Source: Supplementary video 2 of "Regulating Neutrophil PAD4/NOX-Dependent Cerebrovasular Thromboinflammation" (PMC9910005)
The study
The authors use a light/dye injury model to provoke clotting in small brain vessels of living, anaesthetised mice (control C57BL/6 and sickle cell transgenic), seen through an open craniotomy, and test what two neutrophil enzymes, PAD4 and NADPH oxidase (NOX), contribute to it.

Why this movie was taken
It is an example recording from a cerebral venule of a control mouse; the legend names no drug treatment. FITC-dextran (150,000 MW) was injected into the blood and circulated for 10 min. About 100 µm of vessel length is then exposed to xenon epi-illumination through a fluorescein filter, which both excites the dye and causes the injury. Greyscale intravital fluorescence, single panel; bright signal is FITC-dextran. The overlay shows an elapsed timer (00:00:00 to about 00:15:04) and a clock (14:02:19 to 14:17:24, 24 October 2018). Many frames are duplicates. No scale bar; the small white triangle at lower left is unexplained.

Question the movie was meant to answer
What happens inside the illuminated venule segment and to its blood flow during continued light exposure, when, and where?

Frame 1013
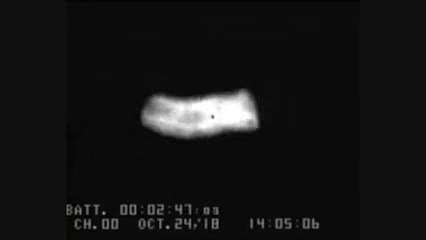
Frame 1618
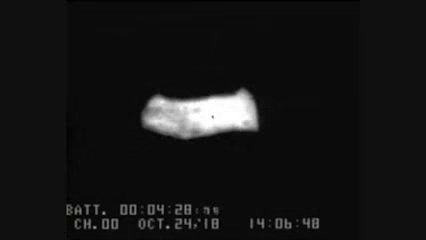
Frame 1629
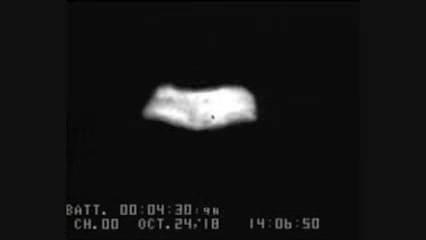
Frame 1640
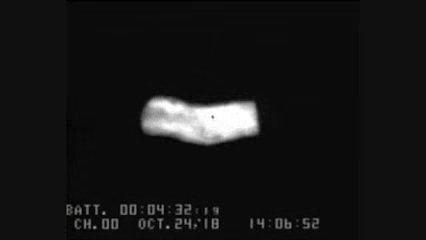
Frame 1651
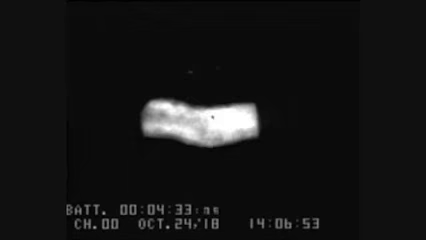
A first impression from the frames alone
The first broad deposits slide and fragment instead of growing where they form. Seen: a grey mass about 25 µm long at 2:33 is joined by a second near mid-segment (2:47–3:00). The second stretches and loses its outline by about 3:37, and the downstream mass is gone by 4:06, while the wall's bend stays put and plasma signal largely returns by 4:00. Established: platelet thrombi on injured endothelium usually start anchored and can shed emboli. Inference: anchorage is weak here, and stoppage may depend on material collecting downstream of the lit stretch.

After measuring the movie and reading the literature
Early brain-venule clot grows, then slides away
In one light-injured mouse brain venule an early dye-excluding clump first grew in place, then slid along the vessel at roughly half a micrometre per second and faded, and similar sliding is seen in a sickle-mouse venule.

Two limits come first. The second mass grew before it slid: from 2:32 to 2:52 its edges moved apart at -0.25 and +0.23 px/s, so the reader's 'instead of growing where they form' fails. And the saturated right half hides where that mass began.

The slide itself is real for one of the two masses. Between 2:52 and 3:28 it moved 0.51 px/s leftwards, about 0.45 um/s on the nominal scale. Without registration it still moved 0.46 px/s, while three wall features moved 0.04 px/s or less. For the first 27 s both edges moved alike, -0.42 and -0.55 px/s, which is translation rather than growth at one end. It then paled, and after 3:28 only its left edge advanced, so spreading or growth is as good a reading there. The first mass, visible from 2:13, stayed nearly still for about 50 s. A dark notch then occupied the left exit corner and cleared by 3:53; that this is the same mass is likely but not shown. Dye signal largely returned by about 3:50.

Other movies lend partial support. In the sickle-mouse venule two of two masses slide by eye, one crossing a fixed branch mouth and leaving, though two attempts to measure their edges failed. The sickle arteriole has one-way tracks; the control arteriole has mixed slopes. That is two of three other movies, and one of two control vessels.

I favour a loosely held aggregate that flow drags, stretches and clears. Movement is seen; platelet identity, wall contact, weak anchorage and the downstream direction are inferred. One analysis gave no support: the shuffled control of the cross-correlation had the same median as the data. The suggestion that stoppage depends on material beyond the lit stretch is untested, because nothing there is imaged.

The paper plots cessation times and shows onset and cessation stills. Its onset still from this movie is at 4:19, two minutes after these masses appear; in the sickle venule the still falls during a slide. Its text has no word on emboli or detachment, and the supplement adds only legends.

Unstable thrombi that shed before occlusion are known, and fragments have been seen leaving cerebral venules. What remains is slow bodily creep in this model, measured in one mass. It is a modest new case of a known kind, and older embolization papers I could not open may already describe it.

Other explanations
1. Anchored thrombus eroding upstream and growing downstream, ~17%. For: growth in place at first, and spreading with a stalled right edge after 3:28. Against, for 2:52-3:18: both edges move alike and the template correlation is 0.98; V4's mass leaves clear wall behind. It may hold for mass 1.
2. Drift, tissue motion, focus, ~3%. Against: unregistered mass moves -0.46 px/s while wall features move 0.04 px/s or less. Focus blur hides masses briefly.
3. Plasma or red-cell stream pattern, ~4%. Against: a closed body for tens of seconds, crossing a branch mouth in V4.
4. Saturation or bleaching, ~1% for the slide, but it may explain where mass 2 first shows.

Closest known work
Nearest: PMC5576334 (opened): carotid thrombi in beta3 DiYF mice are loosely packed, detach and delay occlusion; wild-type mostly do not. Same: shedding before occlusion. Differs: large artery, mutant platelets, washing away not slow creep.
PMC4561902 (opened): ADP-induced thrombi in mouse cerebral venules (caffeic-acid group) broke into fragments carried away after ADP stopped. Same vessel type and fragmentation; no light/dye injury in venules, no creep.
PMC7697101 (opened): same light/dye brain model; onset and cessation times, no moving thrombi in the passages returned.
PMC7664321 (opened): review; emboli counts are a standard readout, single platelets roll or slide on vessel wall.
PMC11358028 (opened): sinus thrombosis imaging; nothing on sliding in the passages returned. PMC8472522 (opened): VWF review, not informative.
Left as new: slow bodily creep of a broad mass in this cerebral light/dye model, measured in 1 mass. Older microvessel embolization work (e.g. Broeders 2002, cited in PMC7697101) could not be opened and may cover it.

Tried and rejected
Against or uninformative: base-divided cross-correlation gave only -0.1 to -0.4 px/s, and its shuffled control had the same median shift (-1 px, IQR -5 to 8), so it does not prove motion. First edge tracker failed; V4 numerical edges failed twice, so V4 masses rest on sight and kymograph. A lower-wall feature tracked at +0.15 px/s, opposite to the drift, unexplained. Wall bend went 58->51 px over ~2 min after registration. First time block of this movie: score 0.17 vs mirror 0.15, no direction; V3's first two blocks are at shuffle level; V1 has 5 negative and 3 positive slopes. The dust speck is fixed to the camera, so it only checks the tracker, not tissue motion. Registration was fitted to wall edges, so registered wall stillness is partly built in; the unregistered control in a check answers this. Cannot be run here: platelet label, downstream imaging, flow speed.

